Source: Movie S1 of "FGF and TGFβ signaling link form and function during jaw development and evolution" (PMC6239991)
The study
The authors compare jaw development in Japanese quail and white Pekin duck, whose jaw-closing (mandibular adductor) muscles attach differently to the lower jaw. They ask how jaw form, mechanical forces and FGF and TGFβ signaling relate to a secondary cartilage at the duck muscle insertion.

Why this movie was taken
It belongs to the in ovo recordings used to measure embryonic jaw motility in the two species from stage HH32 to HH38. An endoscope (4 mm, 30° arthroscope with fiber-optic light) was submerged in the albumen of an egg kept at 37.5 °C, after 15 min of acclimation to the light. The circular field is the endoscope view, in natural colour with no fluorescent marker. No drug treatment is stated for these recordings. Whether this embryo is quail or duck, its stage, the playback speed and the scale are not given. Full recordings lasted 10 min; this file is 451 frames.

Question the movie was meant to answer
Does the embryo move its jaw during the recording, and if so, how and when?

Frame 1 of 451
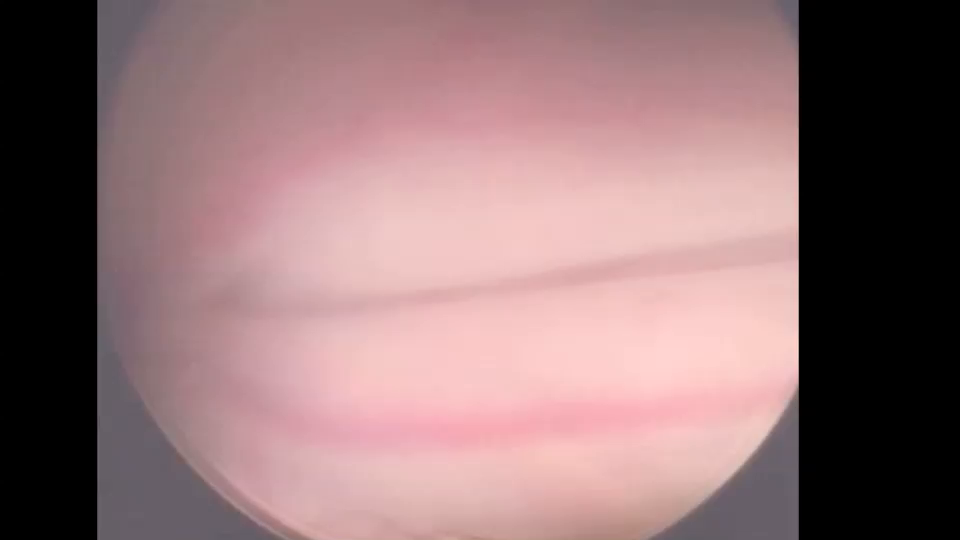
This is most likely the beak of a living bird embryo in its egg, with upper and lower jaws meeting along the narrow dark cleft that I read as the mouth line. The pale tissue on either side would be jaw mesenchyme and young skeleton under thin skin, and the redder bands bordering it probably reflect blood showing through skin or membranes. Which end of the cleft is the beak tip is not yet certain.

Bursts in cranial motor neurons drive the young jaw muscles: the depressor opens the lower jaw and the mandibular adductor closes it (PMC9490420). In chick, hindbrain-wide spontaneous discharge fades after about day 8 (PMC4981603) while beak clapping is reported from day 9 (PMC9490420), so which circuit starts jaw bursts at these stages is uncertain. In duck the adductor insertion on the surangular bone forms a secondary cartilage that needs mechanical stimulation; quail lacks it (PMC11777486). How the jaw moves therefore bears on the forces its progenitor cells feel, and on the FGF and TGFβ signaling that may respond.

For now the jaws look slightly parted, because the cleft stays dark along its length and broadens toward one end. A nearly closed jaw could be resting between bursts or held by muscle tone; one frame cannot separate these, nor identify the species. The test will be whether the cleft widens independently of whole-head movement.

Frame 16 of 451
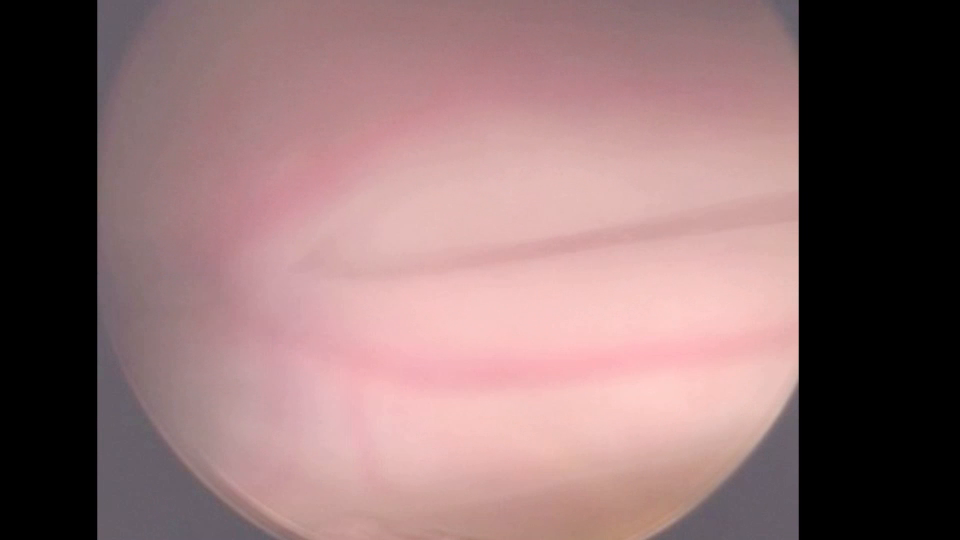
The head, or the view of it, has shifted and probably rolled slightly, but the jaw has not clearly opened. The upper and lower jaws move together, steadily, while the cleft between them stays about equally slender. The lower jaw's pale flank now looks narrower between the cleft and the red band below it, while the upper flank does not narrow to match, which fits a roll better than a jaw swinging on its hinge. Neck or trunk muscle bursts could turn the head, and in chick the amnion's smooth muscle also rocks the embryo; a moving endoscope would look similar.

The shift helps with anatomy: the cleft's narrow end now lies inside continuous tissue that the red band wraps around. This is probably the corner of the mouth, putting the beak tip beyond the opposite, wider end. So far there is no sign that the depressors have pulled the lower jaw down; adductor tone cannot be judged.

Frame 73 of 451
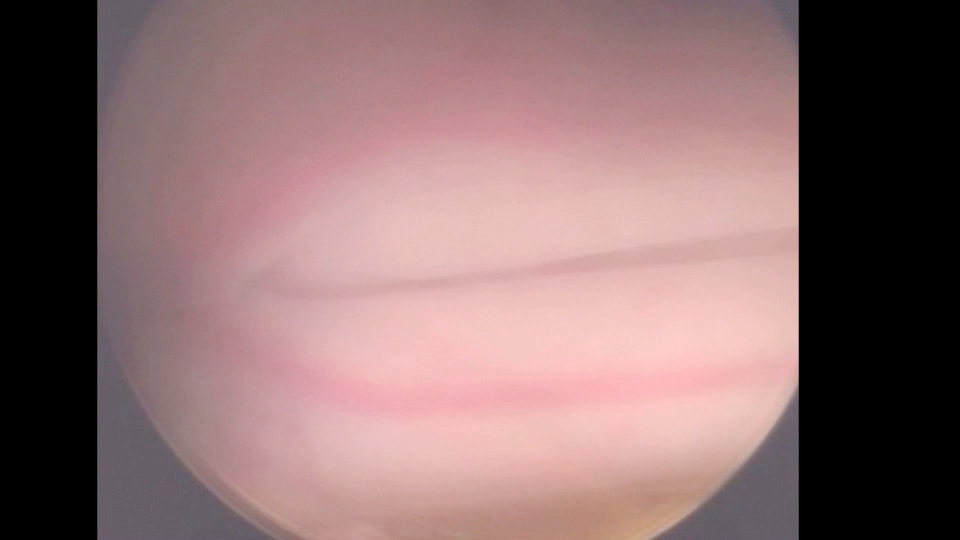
The embryo jerks its whole head once, then makes small jaw strokes: the lower jaw closes against the upper, parts, closes again and parts once more. Early in the interval both jaws and the mouth corner drop together within a few frames, by more than half the lower jaw's visible depth, and then drift back. That is too unified for hinge rotation and fits a neck or trunk burst with recoil, although passive rocking or endoscope movement could look similar.

As the head settles, the cleft thins to almost nothing and reopens, then repeats this while the head is nearly still. In this later cycle, the red band along the lower jaw rises and falls with it while the upper jaw's border stays almost still, which fits rotation at the jaw joint. A small notch persists when the rest of the cleft disappears, supporting its reading as the mouth corner.

Repeated small strokes probably reflect bursts from hindbrain motor neurons. The adductor likely drives closure, loading its insertion intermittently; reopening could come from the depressor or from elastic recoil as the adductor relaxes. Muscle force and cycle rate cannot be read here.

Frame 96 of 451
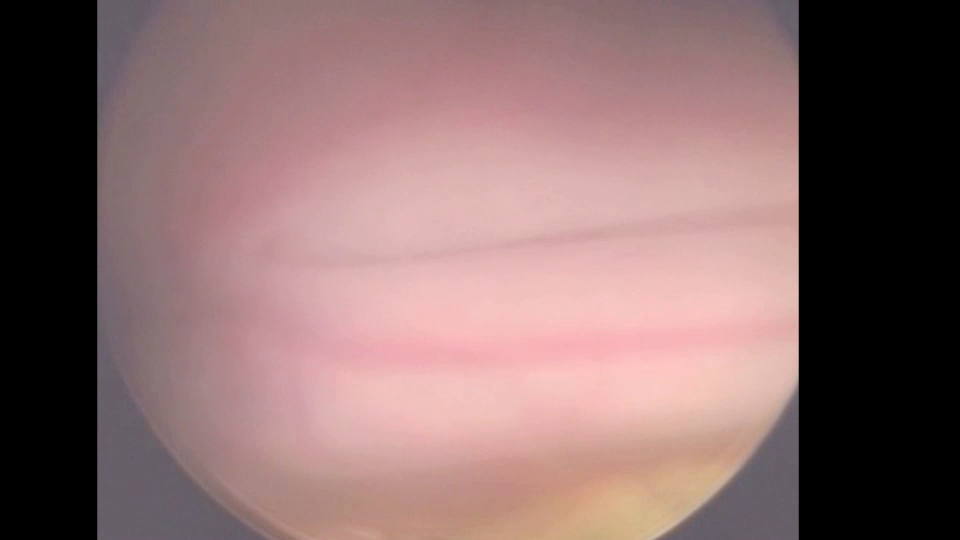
The embryo now mainly moves its whole head, with little independent jaw motion. After a brief pause, the upper jaw, mouth corner and lower jaw drop together in one quick jerk, then return more slowly and continue past their starting position. Hinge rotation would not carry the upper jaw and mouth corner along. A burst in neck or trunk muscles followed by recoil could produce this quick-then-slow pattern, as for the similar earlier jerk, though passive rocking by the amnion or endoscope movement could too.

The cleft narrows during the jerk, partly reopens during the return, and is slender again at the end, but never reaches the near-complete closure seen earlier. The adductor may have contracted weakly alongside the body muscles; in younger chick embryos, up to about day 8, spontaneous discharge sweeps hindbrain and spinal cord together (PMC4981603), but at later stages the two are less tightly linked. However, the lower flank also narrows by the end, suggesting a roll that could foreshorten the gap. I would therefore not count this as a clear jaw stroke, or as evidence of appreciable adductor loading.

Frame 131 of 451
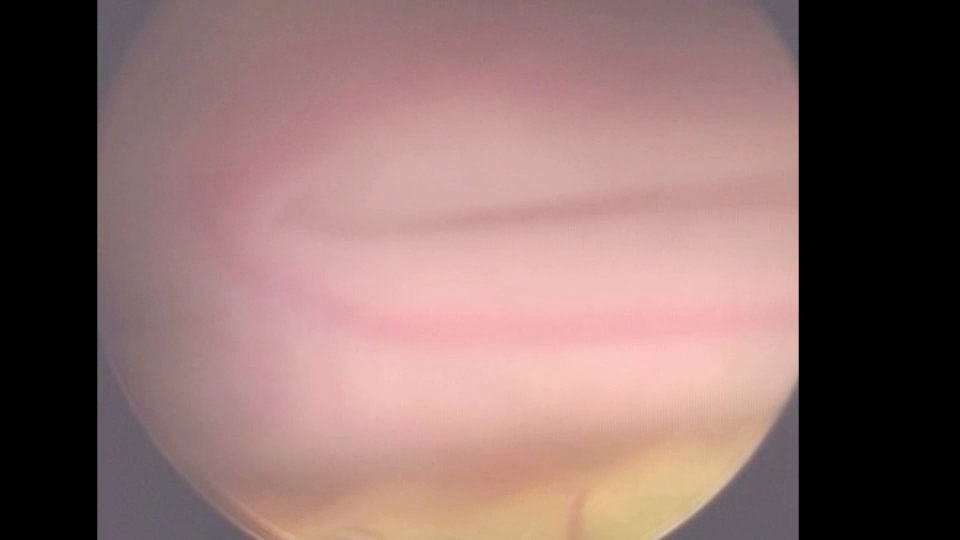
The embryo first moves its whole head again, then opens its jaw slightly. The upper jaw, mouth corner and lower jaw rise quickly, drop back, then rise more slowly as a unit, and the cleft stays slender. Near the end the lower jaw falls away while the upper jaw's border and mouth corner descend less, so the cleft widens, including close to the corner. This unequal drop fits rotation at the jaw joint, although the lower jaw's visible flank also broadens and the whole head is starting to sink, so some roll probably contributes.

The opening probably comes from depressor contraction, or from the adductor relaxing and letting the jaw recoil toward its slightly open rest posture. Either way, it probably unloads active adductor tension at its insertion, though the opening could stretch the muscle passively.

Vessel-bearing yellow tissue, probably yolk sac, comes into view beneath the jaw, and its vessel shifts more than the mouth corner. The embryo and membranes therefore seem to move relative to each other, making endoscope movement alone less likely, though parallax remains possible.

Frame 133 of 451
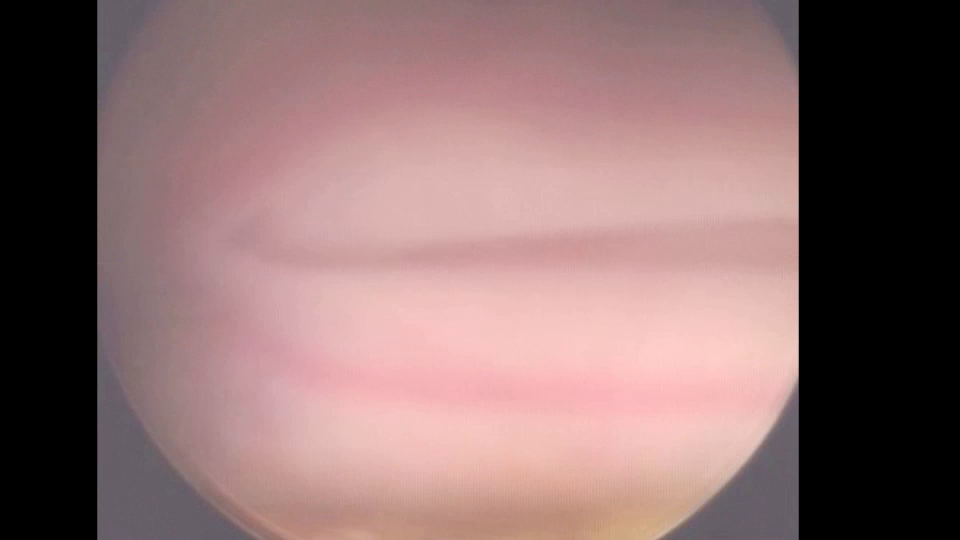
The embryo's whole head drops quickly over these few frames, and its jaw opens a little further on the way. Most of the lower jaw's fall is shared by the upper jaw and mouth corner, so neck or trunk activity, or a shift of the egg or endoscope, probably supplies most of this movement. The lower jaw still falls somewhat farther, and the two lips of the cleft diverge more steeply toward the beak tip while the gap stays slender near the mouth corner. This wedge shape supports a small rotation at the jaw joint.

Both jaw flanks broaden, so the head has probably rolled or come closer to the endoscope. Enlargement alone would widen the gap but would not increase the angle between the jaws. I therefore read this as a modest true opening, with its size exaggerated.

A depressor burst alongside neck or trunk activity would fit, although relaxation of the adductor with elastic recoil could also contribute. As the jaw rotates, the adductor would be lengthened, so its insertion may bear passive tension even if the muscle is silent. This movement alone cannot show whether the adductor is active.

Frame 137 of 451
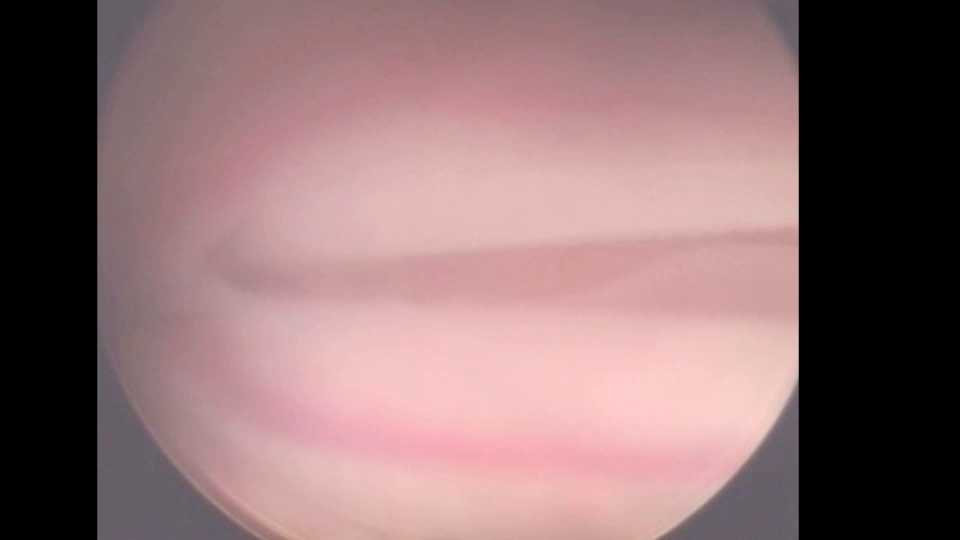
The embryo keeps opening its jaw, now widely enough to expose tissue inside the mouth. The lower jaw drops steadily through these frames, while the upper jaw and mouth corner descend less, so the gap widens along its length and most toward the beak tip. This strengthens the reading of hinge rotation begun in the last interval. The whole head still shifts downward, and the lower flank broadens, so roll or approach to the endoscope probably exaggerates the opening.

A paler surface with an oblique edge becomes visible within the gape. It may be the tongue or the oral surface of the far side of a jaw; it shows no clear movement of its own, so I would not infer tongue muscle activity.

The smooth, sustained descent without re-closure suggests that depressor activity is outlasting the adductor's pull, although adductor relaxation and recoil remain possible. The adductor is probably being stretched further, raising passive tension at its insertion.

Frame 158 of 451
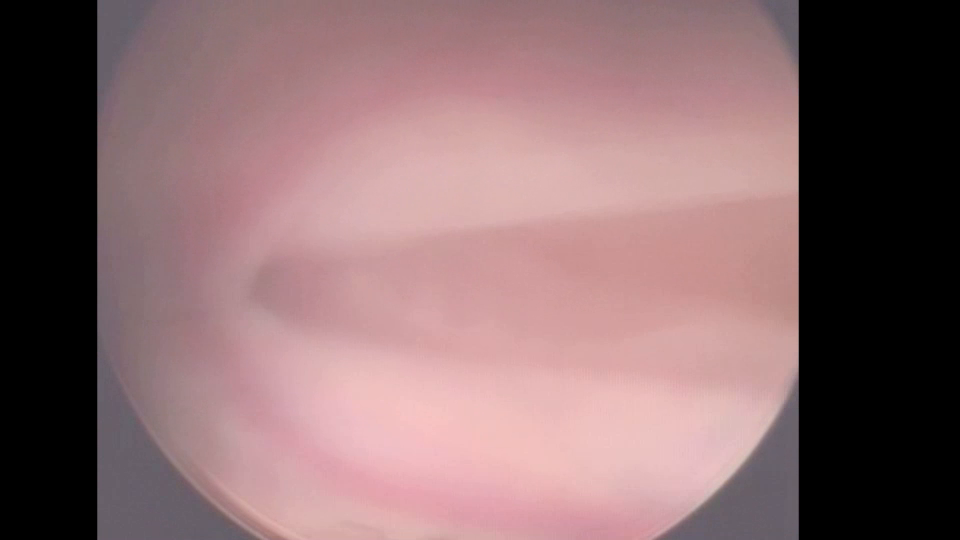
The embryo works its jaw open into a wide gape by advancing and partly reclosing, rather than in one smooth swing. Upper and lower jaws first drop together, the upper sinks a little further onto the lower so the gape narrows, and then they diverge. Next the lower jaw snaps partly shut, narrowing the gape by about a third while the upper jaw's edge stays still and the mouth corner rises much less. The gape then reopens, mostly as the upper jaw lifts, and after a faint check the lower jaw drops again quickly while the upper jaw and mouth corner descend much less. That reclosure and last drop are the clearest evidence so far for rotation at the jaw joint.

The mouth corner changes from a narrow point to a blunt curve, as expected if its skin is being stretched. The pale surface inside, which almost met the upper jaw, now descends with the lower jaw, so it is probably tongue, mouth floor or the lower jaw's far side.

Alternating bursts would fit, with the depressor gaining on each cycle and the adductor pulling back between, so its insertion would be stretched and actively loaded by turns; a lapse in depressor activity with recoil could also give the partial closure. The upper jaw's lift is probably head lifting or roll, although pulling the depressor tendon also protracts the upper jaw in chick (PMC9490420).

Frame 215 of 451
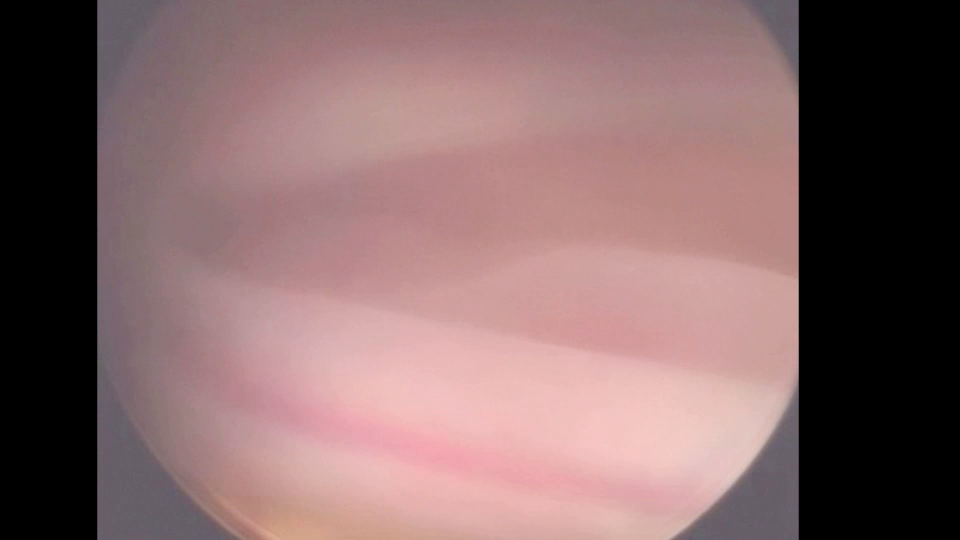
The embryo opens its jaw by another third or more, still with partial reclosures, then holds this wide gape as the whole head rises in view. Three times the lower jaw springs part of the way back up while the upper jaw's edge hardly moves, and each time it then drops beyond its previous depth. With the last interval's reclosures, these come fairly regularly, most six to eight frames apart. The rhythm then fades and the gap between the jaws stays nearly constant as both rise and the lower jaw clears yellow tissue, again probably yolk sac.

The endoscope's own field edge shifts during part of this rise, so instrument movement probably contributes. Late in the rise the upper jaw dims and blurs, while more of the inner pale surface appears beyond the lower jaw's near edge. The head's angle to the endoscope has therefore probably changed, which strengthens the case for this surface being the mouth floor, tongue or far rim of the lower jaw. It shows no clear independent movement.

The regular strokes probably reflect rhythmic motor bursts, with depressor pulls outweighing intermittent adductor pulls or recoil. The later hold suggests sustained depressor activity, with the adductor either quiet or overpowered, although tissue stiffness or membrane pressure could help. The adductor insertion is probably under stretch throughout, with added active tension if the reclosures were muscular.

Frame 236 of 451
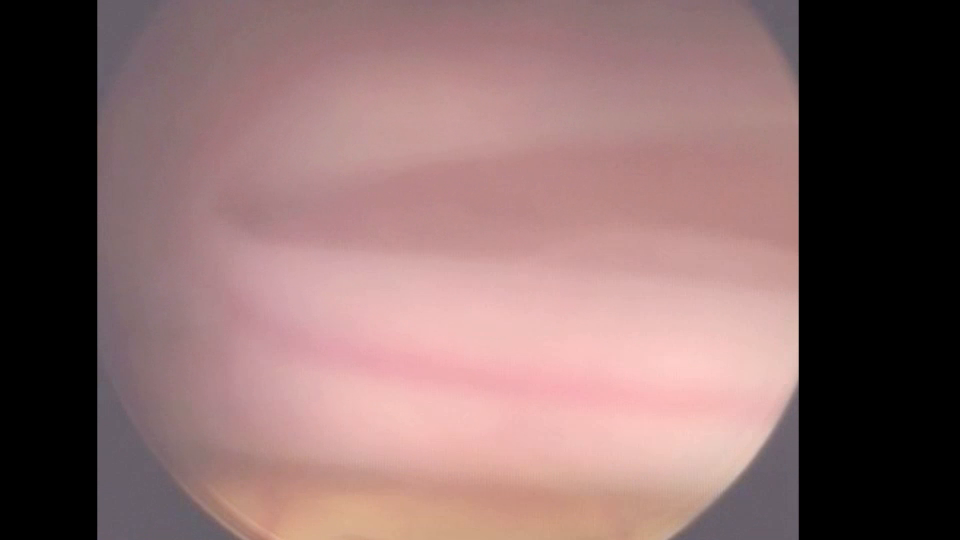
The embryo is ending its long gape and partly closing its jaw, in steps. After a brief hold, the lower jaw swings up, pauses twice for a few frames, and is starting up again at the end. It moves most toward the beak tip, while the upper jaw's edge hardly moves. The wedge between them narrows without closing, and the mouth corner sharpens again, as expected when stretched skin slackens. The lower jaw also lifts further from the probable yolk sac beneath it.

Part of this is probably the head rolling back. The inner pale surface rises less than the lower jaw's near edge and is increasingly hidden behind it. If that surface is the far rim, hinge closure alone should lift both sides about equally; if it is tongue, the near edge could simply rise past it.

Closure broken by pauses could reflect depressor activity fading in stages, with elastic recoil raising the jaw, or separate small adductor contractions. Passive stretch at the adductor insertion should fall as the muscle shortens, but active contraction could replace it with active tension, so net loading is uncertain.

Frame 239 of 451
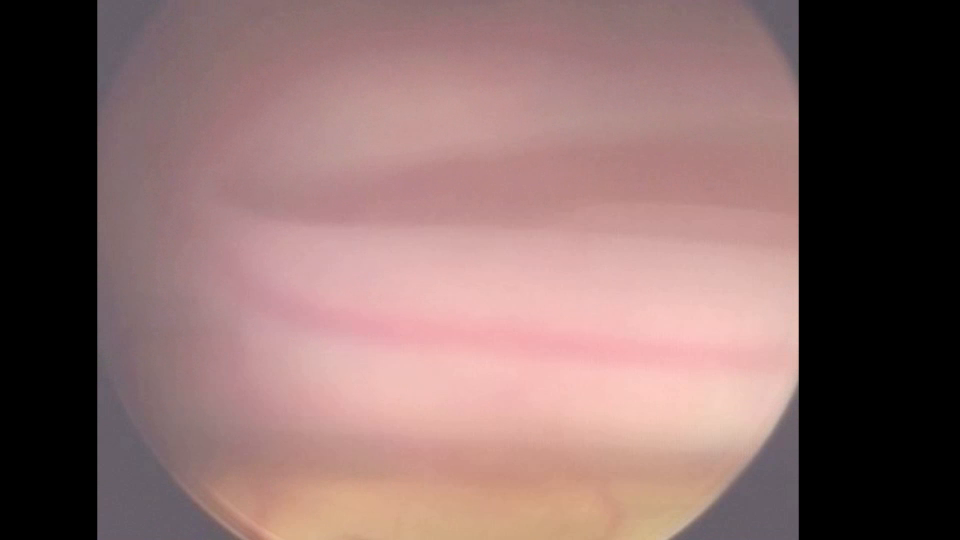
The embryo makes a fresh closing stroke after the pause, quick at first and then slowing. The lower jaw rises in each frame by a little less than in the one before, about twice as far toward the beak tip as near the mouth corner. The upper jaw's edge barely moves, so this still fits rotation at the jaw joint. The gape narrows clearly but remains open toward the tip, so the jaws have not met.

The inner pale surface now rises too, though less than the lower jaw's near edge, which hides more of it. It therefore seems to travel with the lower jaw while the head rolls slightly. Tongue, mouth floor and far rim all remain possible.

Restarting this quickly from a standstill fits a brief adductor burst that then wanes, which would load its insertion. A sudden end to depressor activity, letting stretched tissue recoil toward rest, could look the same, so active loading remains unproven.

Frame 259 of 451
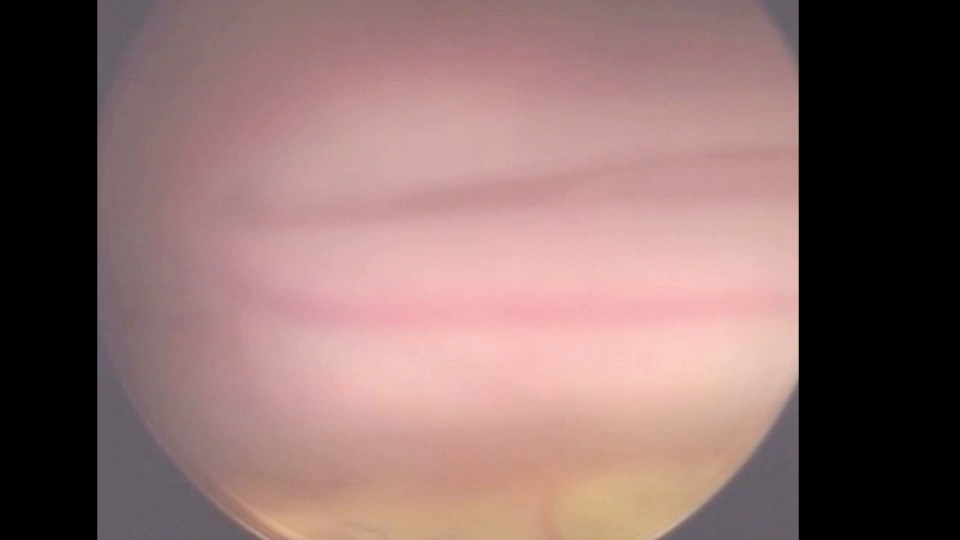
The embryo finishes closing in two separate strokes, with a dip of the whole view between them. The first stroke slows almost to a stop. The mouth corner and both jaws then drop together, the lower jaw slightly more than the upper, so the gape reopens a little. Finally the lower jaw rises while the upper jaw's border stays almost still, clear evidence of rotation at the jaw joint.

The probable yolk sac sinks about as far as the jaws during the dip, and the endoscope's field edge shifts too, so the instrument or whole egg contents probably moved and no neck burst is needed. The inner pale surface becomes more exposed during the dip, probably through a change in viewing angle, then rises almost in step with the lower jaw's near edge. This supports its being part of the lower jaw or resting in it. It nearly meets the upper jaw, leaving a thin dark line, but the near edge stays farther away, so full closure is unproven.

A restart after stalling, like the one before it, fits a fresh adductor burst better than one continuous recoil, and would briefly load its insertion. The dip may also have disturbed the jaw passively, so recoil remains possible.

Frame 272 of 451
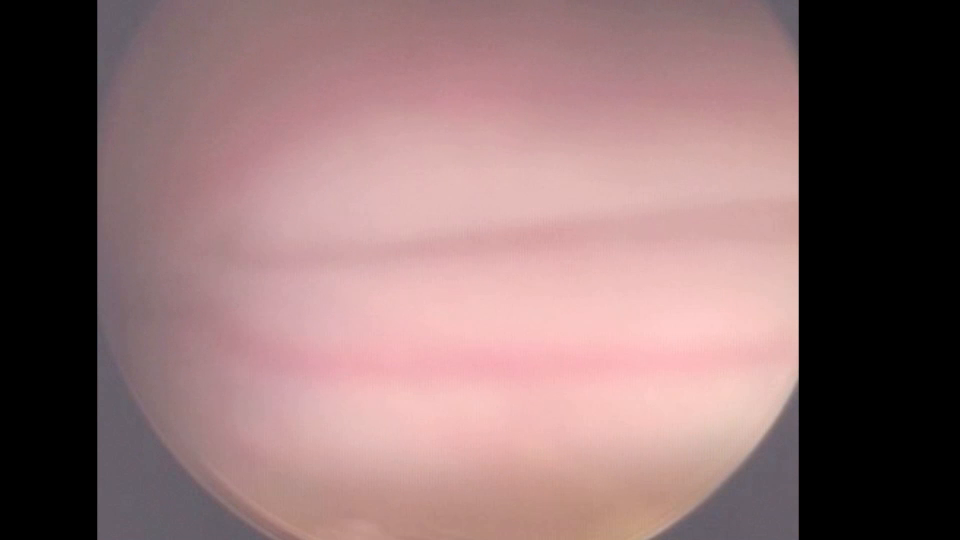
The embryo brings its jaws almost fully together, pauses, then lets them part again. At first the lower jaw rises clearly more than the upper jaw, and the cleft thins to a faint line as the inner pale surface disappears behind the lower jaw's near edge. The preceding stroke therefore continued to near-complete closure. That fits an adductor burst, briefly loading its insertion, though recoil plus a slight head roll could contribute.

After the pause, both jaws and the mouth corner descend together with little gape. The probable yolk sac drops by a similar amount, so the whole egg contents or the endoscope may have moved; neck muscle activity is not needed to explain it.

Only late in this descent does the lower jaw outpace the upper, reopening a shallow wedge toward the beak tip. The lower flank also broadens, so roll or approach exaggerates it. The final gape is slight, as before the closure, so adductor relaxation and recoil toward rest would suffice without a strong depressor burst.

